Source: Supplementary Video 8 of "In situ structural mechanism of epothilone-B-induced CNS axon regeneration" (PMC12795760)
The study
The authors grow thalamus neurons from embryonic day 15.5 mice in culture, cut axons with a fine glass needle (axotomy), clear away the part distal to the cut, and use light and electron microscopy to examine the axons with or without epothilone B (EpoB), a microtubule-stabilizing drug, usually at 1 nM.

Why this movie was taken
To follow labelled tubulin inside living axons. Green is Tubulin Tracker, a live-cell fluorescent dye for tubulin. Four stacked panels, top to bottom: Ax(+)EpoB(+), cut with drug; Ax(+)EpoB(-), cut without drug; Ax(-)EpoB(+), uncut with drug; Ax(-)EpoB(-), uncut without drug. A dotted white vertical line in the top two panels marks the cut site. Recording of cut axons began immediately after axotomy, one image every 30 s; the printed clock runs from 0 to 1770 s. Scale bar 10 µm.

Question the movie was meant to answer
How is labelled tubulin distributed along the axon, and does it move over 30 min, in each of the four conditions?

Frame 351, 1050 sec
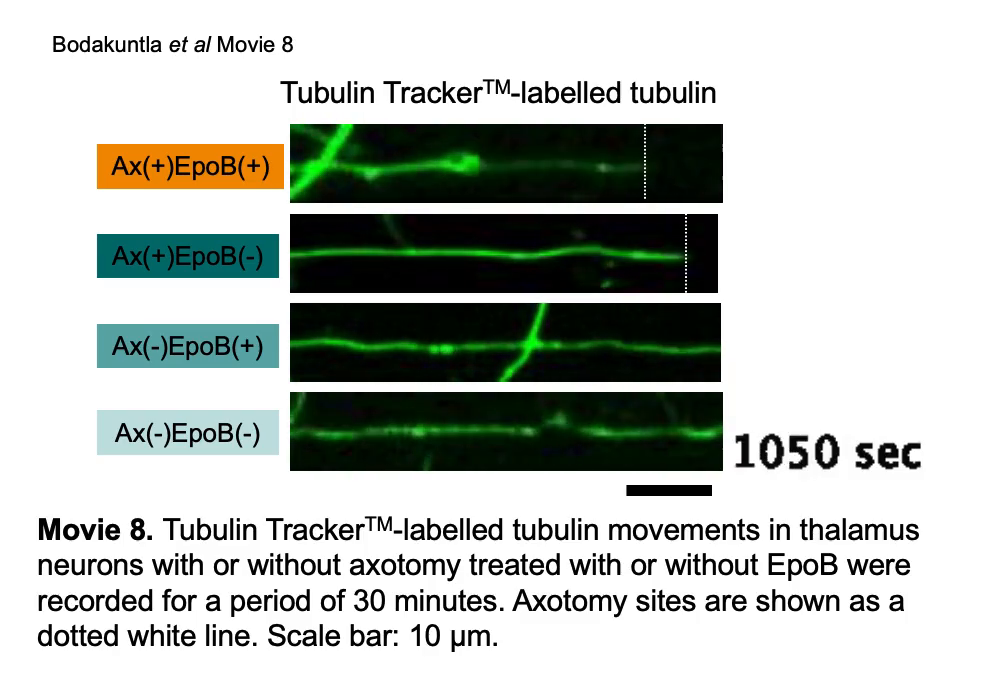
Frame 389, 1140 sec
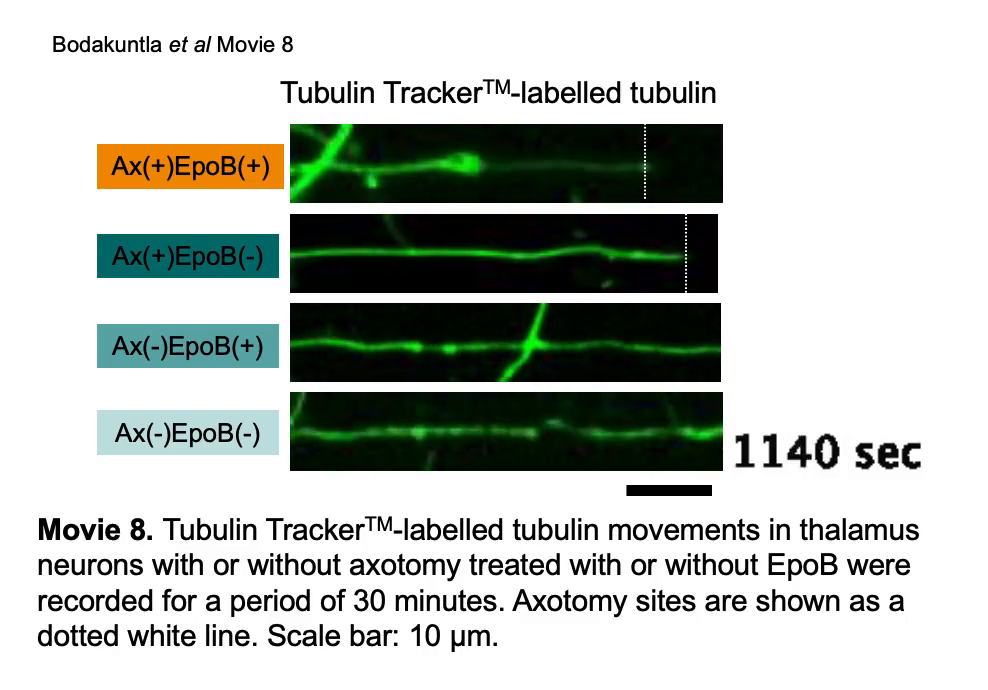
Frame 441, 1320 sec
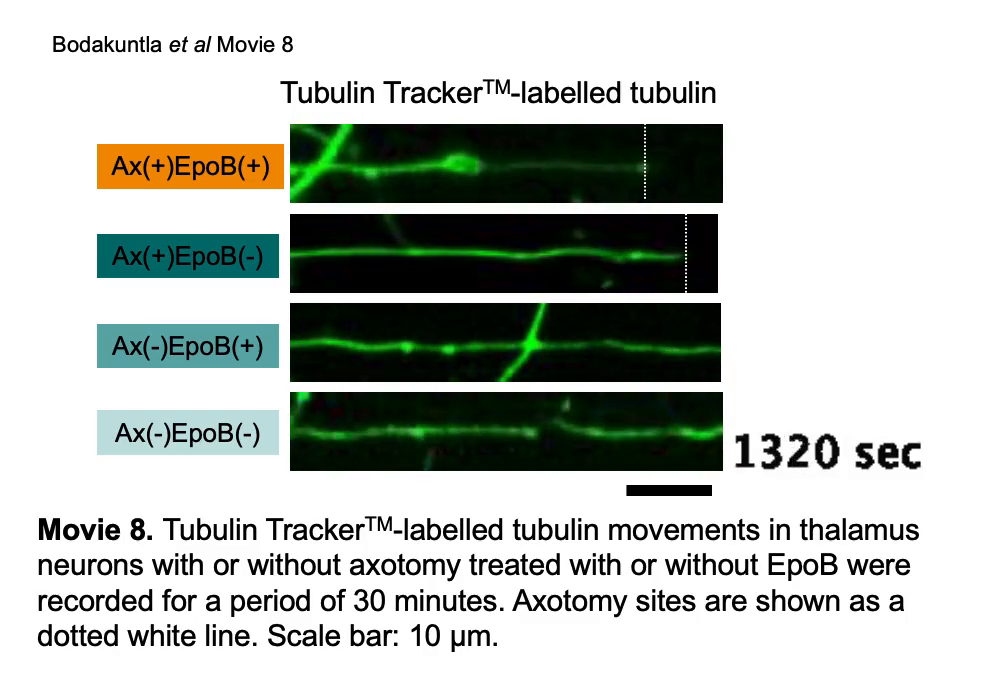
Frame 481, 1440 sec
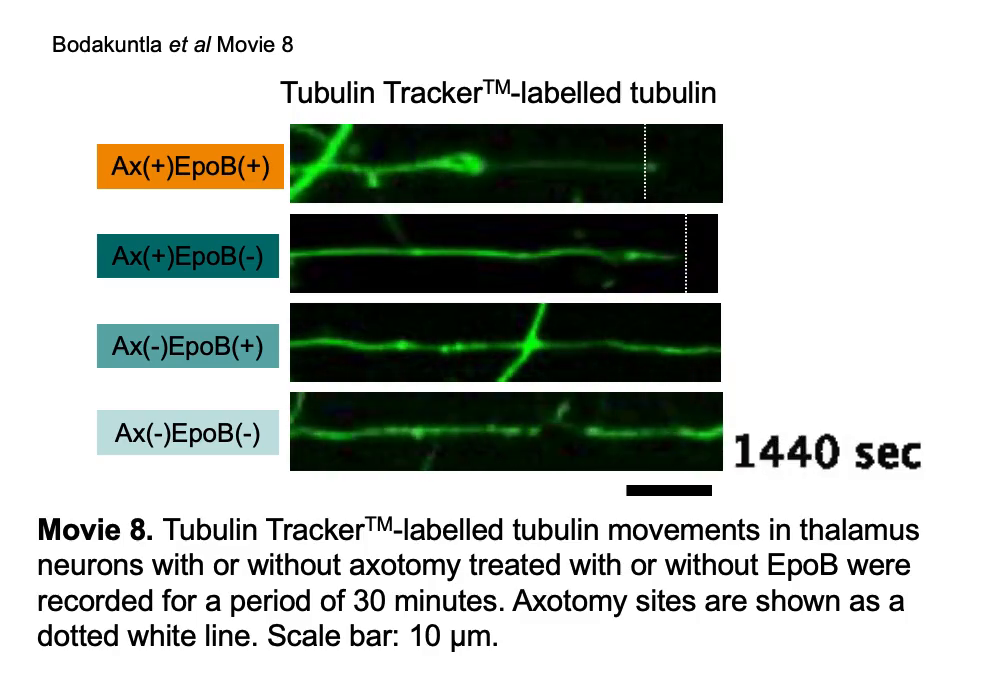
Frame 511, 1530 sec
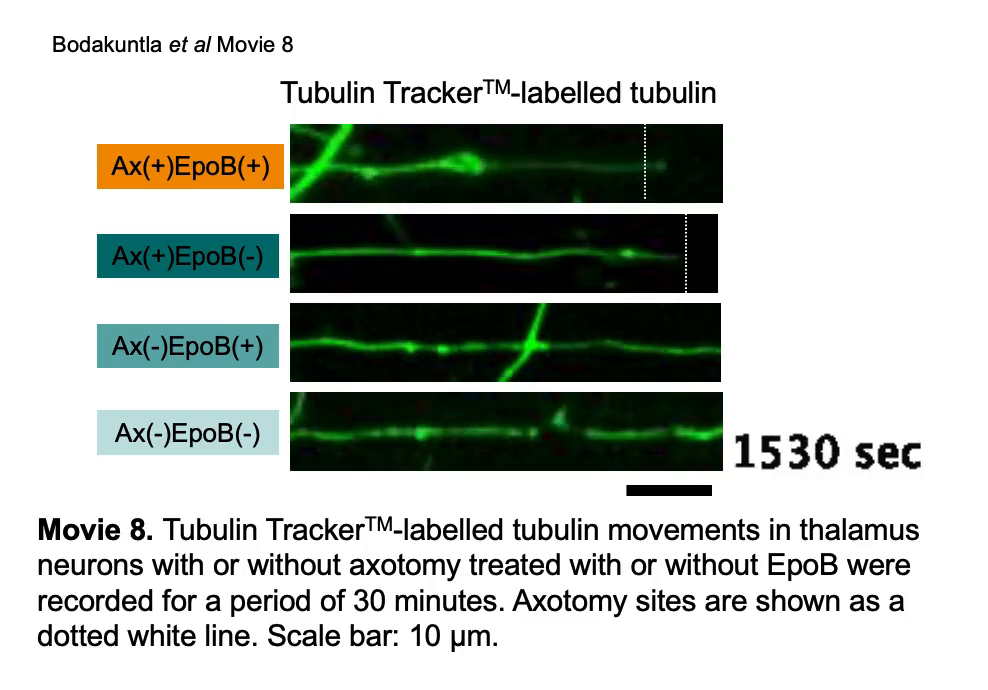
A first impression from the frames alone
Discrete packets cross a nearly unlabelled strand and seem to load the severed tip. Seen: a spot lies about 7 µm past the bulb at 1020 s, about 15 µm past it at 1050 s, and a weaker spot sits at the cut from 1080 s. A second bright spot lies about 9 µm past the bulb at 1560 s. It is gone by 1590 s, when the tip brightens sharply and stays bright. Inference: if each is one object, the speeds are about 0.26 and 0.4 µm/s, which suits motor-driven delivery better than diffusion or polymer growth. The strand must then hold at least a few usable tracks despite its weak label. If the cargo is itself tubulin (clusters, oligomers or short microtubules), this would be packet-wise supply of building material to a cut central axon. It could equally be an organelle that takes up dye. The second event links the loss of a spot with a lasting gain at the tip, but it rests on one 30 s interval.

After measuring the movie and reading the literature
Tubulin spots travel to a cut axon's tip
In the single cut axon shown with epothilone B, two tubulin-dye packets appear to cross a thin faint stretch and remain at the cut end, an instance of the tubulin-cluster delivery that the source paper reports from this same movie.

What could not be tested comes first. With one image per 30 s, one dye and display-scaled video, this movie cannot identify the cargo, motor or tracks. There is one cut axon with drug, and two inferred packets in it.

That axon has a bright bulb, then a thin weakly labelled strand to the cut. Only three strong spot images occur on the strand in 30 minutes. At 1020 and 1050 s a spot is 12.6 and then 4.9 µm short of the cut; at 1080 s a spot sits at the cut and stays. At 1560 s another is 10.4 µm short, and 30 s later the tip roughly doubles and stays bright. Both packets, 2 of 2, are followed by a lasting tip gain. As single objects they move at about 0.15 to 0.4 µm/s, faster than ordinary microtubule growth and suited to a motor.

The label roughly balances. For the second packet the bulb loses about 15,400 units, the spot holds 16,000 and the tip gains 18,100; bulb loss and tip gain are the largest of 45 steps tested. For the first, the spot holds about 8,500 to 9,100 and the tip gains 7,100, but no bulb loss is detectable. A bulb fall at 1290 s had no visible packet, and strip sums depend on the window. Nearby structures did not brighten with the tip, which weighs against refocusing.

My earlier no-drug control used wrong rows. Corrected, the cut axon without drug shows only smaller transients, up to 329 units, while added copies of the packets are always found, at 600 to 995. The uncut axon with drug has many moving puncta in both directions. So movement goes with the drug in these panels, one axon each, and does not need the cut. The uncut axon without drug is too variable to exclude dim packets.

The first spot pauses at the cut, then creeps about 2 µm. A faint stub was already there, so this is not clear regrowth.

Other movies show moving puncta (2 of 3) but not tip loading (0 of 3, not testable).

The paper makes the main claim from this video, prints this axon in Fig. 4b, and draws the delivery in Fig. 6d. It is the nearest known work. Only event timing, the pause and the rough balance are left as new. Tubulin clusters remain the likeliest cargo, but dye-bearing organelles are not excluded.

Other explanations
(1) Dye-positive organelle or vesicle moved by a motor (about 20%). For: the paper sees vesicles along shoots and no organelle marker was imaged with these spots. Against: puncta rise with EpoB dose and the dye alone is dark. Not separable here.
(2) Separate objects or debris (about 5%). Against: all spots lie on the strand, tip gains last, packet 2 balances at both ends.
(3) Tip refocusing or local beading (about 5%). Against: side axon and strand do not brighten with the tip. A local height change of the tip remains possible.
(4) Compression or display artefact (under 3%): spots last one full source image and stand 11-18 SD out; exact sums are still unsafe.
(5) Microtubule growth alone (under 3% for the runs): too slow by established rates; it could explain the later creep of about 0.9 µm/min, as could sliding.

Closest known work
Nearest: PMC12795760 (opened; source). Same axon, same dye, same claim of anterograde cluster delivery. Left as new: only event-level timing, the pause at the cut, filling of a stub already present, and a rough label balance, in one axon.
PMC5703968 (opened, passages): mobile beta-III-tubulin fragments co-transported in axons; synuclein particles about 0.7 µm/s. Similar idea of moving tubulin; no EpoB and no loading of a cut tip in the passages read.
PMC4893161 (opened, passages): slow transport of dynein through short kinesin-1 contacts; doubts that tubulin co-transport explains it. Different cargo.
PMC4600729 (not opened, listing only): kinesin-5 as polymerase; background to monastrol.

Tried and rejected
Correction: my first report used the panel 2 result of a check as a control. Its rows missed the axon body, as did a check for panels 2-4 and both panel 2 bands in a check. A check repeats it on the axons with added spots, and replaces those results. Kymographs of Videos 9 and 10 in checks failed; Video 9 was redone in a check, Video 10 was judged by eye.
Rejected: the 2 µm creep as clear regrowth (the stub edge is older, though a compression-block edge there is not excluded); exact mass balance (window-dependent); movement as specific to cutting (uncut drug panel). The dye off-target search gave no direct test of organelle labelling.

